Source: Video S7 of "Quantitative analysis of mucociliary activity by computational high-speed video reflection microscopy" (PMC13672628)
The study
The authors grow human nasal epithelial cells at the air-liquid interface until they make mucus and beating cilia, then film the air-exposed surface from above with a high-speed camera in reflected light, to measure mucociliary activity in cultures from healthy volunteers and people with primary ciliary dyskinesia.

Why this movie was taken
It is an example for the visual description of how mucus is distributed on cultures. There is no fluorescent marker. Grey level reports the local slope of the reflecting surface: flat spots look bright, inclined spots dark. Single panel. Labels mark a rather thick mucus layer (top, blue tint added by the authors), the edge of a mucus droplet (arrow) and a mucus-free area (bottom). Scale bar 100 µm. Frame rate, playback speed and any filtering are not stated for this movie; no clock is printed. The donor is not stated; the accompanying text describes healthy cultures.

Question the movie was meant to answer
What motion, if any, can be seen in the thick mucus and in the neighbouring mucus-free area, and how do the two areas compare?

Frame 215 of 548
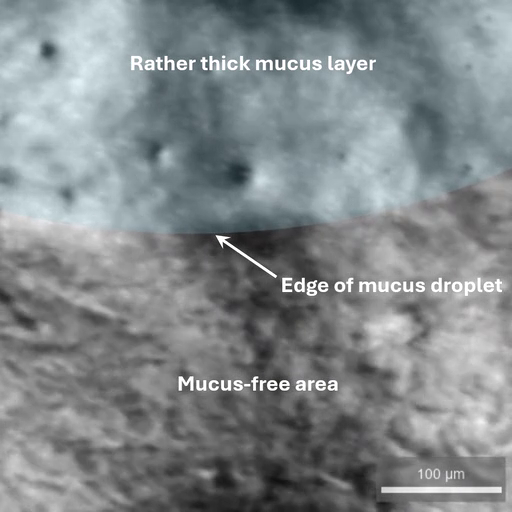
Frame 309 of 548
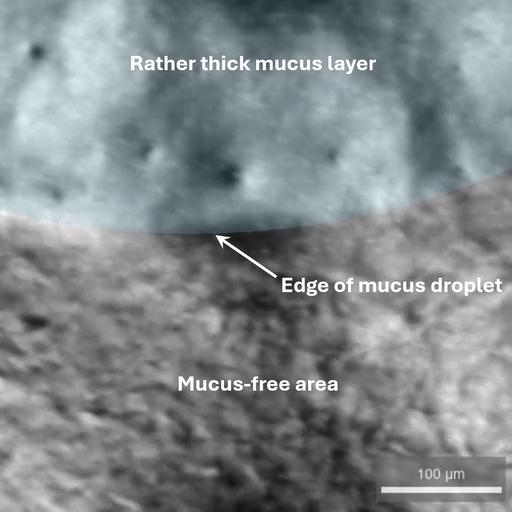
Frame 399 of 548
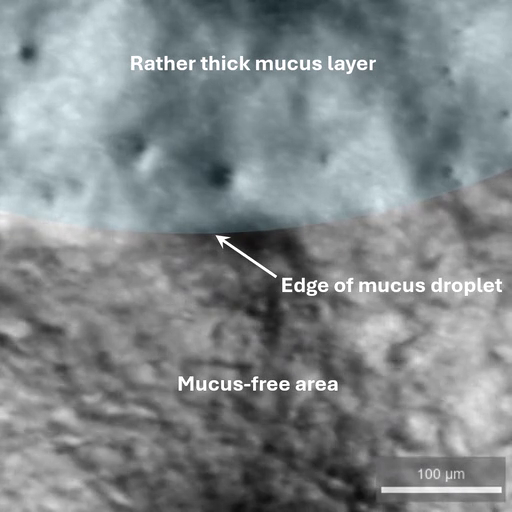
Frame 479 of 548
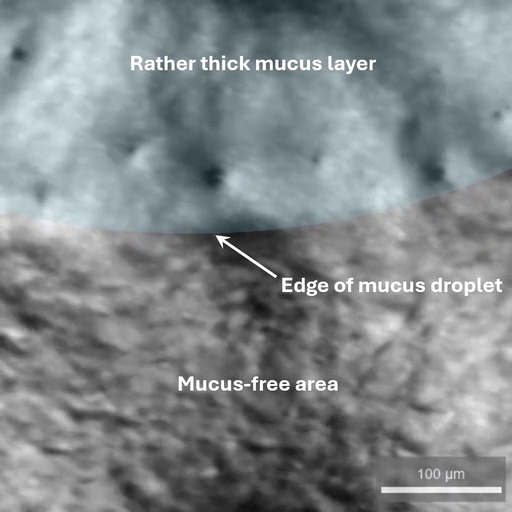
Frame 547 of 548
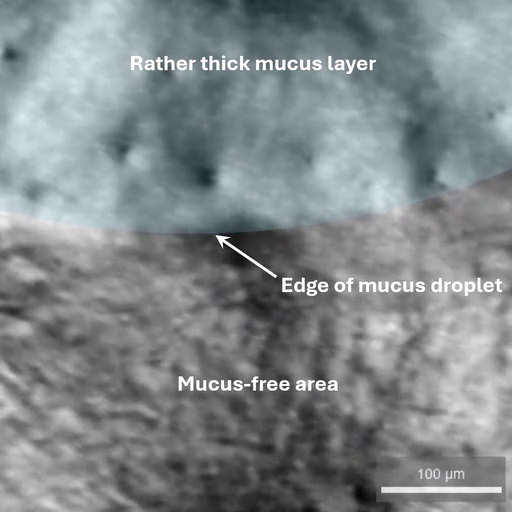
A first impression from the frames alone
Surface waves run the same way as the mucus but more than twenty times faster, so each cycle carries the gel only about 2 µm. Seen: a dark flank slope runs about 14–25 µm with the drift in frames 379–393, 467–479 and 533–547, while the pits advance about 0.08 µm per frame. A dip in the nearby film slides about 20 µm and resets in frames 285–313. Known: airway wave direction relative to the effective stroke is debated, and mammalian tracheas filmed by this method show waves nearly along transport (PMC8827335). Inference: an apparently symplectic wave with strong slip or recoil, so this thick gel may be carried inefficiently. A new image appears only about every three frames, so undersampling could reverse the apparent wave direction.

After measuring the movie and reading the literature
Mucus waves outrun the mucus, same direction
In one film of cultured human nasal tissue, ripples at the ciliary beat period cross a mucus droplet in the direction the mucus drifts but about 20 to 30 times faster, which is normal for waves of beating cilia and is not evidence that the mucus is carried badly.

Two tests the claim needs could not be run: the unblended recording at its true rate, and beads tracked together with ciliary strokes. The one other film with transport does not confirm the alignment inside moving mucus (0 of 21 channel windows).

Within this film the observation holds. Four of four followable pits in the droplet move left at 0.080-0.093 µm per frame, about 2 µm per beat. The neighbouring film does not drift. Around the same four pits, the surface pattern at the beat period also moves left in four of four, at 1.8-2.5 µm per frame, 19-30 times the pit speed. The right flank gives about 2.0.

Leftward power exceeds rightward in 61 of 63 windows, but passes a shuffled-frame limit in only 41: 23 of 35 in the droplet and 18 of 28 in the film. Mid-droplet (1 of 7) and the right film (2 of 7) fail mostly. Film waves also spread widely in heading, so the single sliding dip at frames 285-313 proves little. Time reversal inverts the bias in four of four regions.

The reader feared that undersampling reversed the wave. The file carries seven source images per twenty frames, eight per beat. Subsampling the authors' Video S3 to roughly one image per beat abolishes correlation within a few images, unlike S7, which behaves like S3 at eight per beat. Reversal is unlikely, though this compares different cultures.

The inferred slip is not needed. A metachronal wave is a moving phase whose speed is wavelength times beat frequency (established knowledge); it need not resemble carriage. The top-left pit was never net backward over 23 beats, yet it does wobble at the beat and 12% of smoothed frames step back, so slight recoil remains possible while strong recoil is not seen. Two micrometres per beat is within published mammalian speeds and frequencies.

S1 and S3 show no transport. In S6 the downward lean agrees beside the channel in 19 of 28 windows, not in it.

The source measures both speeds but I found no relation between them, and the supplement adds only algorithms and Fig. S1. No figure files were available. The nearest paper, PMC8827335, reports waves along transport in six animal species, at 4-8 times transport speed in mammals. What remains new is one human-culture droplet with a higher ratio. Cilia were not imaged, so 'symplectic' and any cause stay inferred.

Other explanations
1. Undersampling reverses the wave: about 5%. The decisive test, the unblended recording at its true rate, could not be run. Indirect test: S7 at source rate correlates 0.66 with the next image and 0.46 after 8; S3 subsampled to 0.79-1.15 beat per image gives 0.0-0.31 and no revival, while S3 at about 8 images per beat reproduces the S7 curve. Different culture, so not proof.
2. Strong slip or elastic recoil, inefficient carriage: about 8%. Bead tracking with side-view strokes could not be run. Against: 0 of 23 beats net backward; beat-band wobble 0.3 µm implies about 0.08 µm/frame peak velocity, about equal to the 0.092 mean. For: the wobble is real (strongest bin 0.19 µm, floor 0.016) and 12% of smoothed frames step back, so slight recoil is not excluded. Published mammal speeds 20-80 µm/s at 10-15 Hz mean about 1.3-8 µm per beat, so 2 µm is ordinary.
3. Blending or moving shading mimics a wave: about 2%. Neither gives opposite results on time reversal, and the film shows the wave without drift.
4. Alignment is a local coincidence in a disordered field: about 25%. One droplet counted; S6 does not confirm within mucus.

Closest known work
Nearest: PMC8827335 (opened): reflection microscopy of tracheas from six species; median angle between wave and transport 4-13 deg, 'predominantly symplectic', waves 4-8 times transport in mammals, about equal in birds. Same: method family, alignment, faster waves. Left as new: one human nasal-culture droplet with a ratio of 19-30.
PMC13672628 (opened): source; both speeds measured, relation not found.
PMC5799192 (opened, passages): rotating mucus on human bronchial cultures, up to about 200 µm/s at the chamber edge; no wave-to-mucus comparison in passages read.
PMC11444503 (opened, passages): metachrony goes with about 48% faster transport in human and ferret airways; no speed ratio in passages read.
PMC12193728 (not opened, abstract only): ciliary activity of human nasal cultures on different inserts.

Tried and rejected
First pit tracker jumped between pits except the top-left one; replaced by template tracking. First drift script crashed. My first draft gave a ratio of 21-36 by dividing spectral speeds everywhere by one pit; local pairing gives 19-30. It also counted S6 as a repeat with a ratio near 60: withdrawn, since 0 of 21 channel windows pass shuffling and the lag-following there used correlations of 0.1 or below. 'Shuffled about 1.1' was also too neat: single shuffles ranged 0.65-1.31, so a 60-shuffle limit is now used. Low block drifts near static shading were not used.

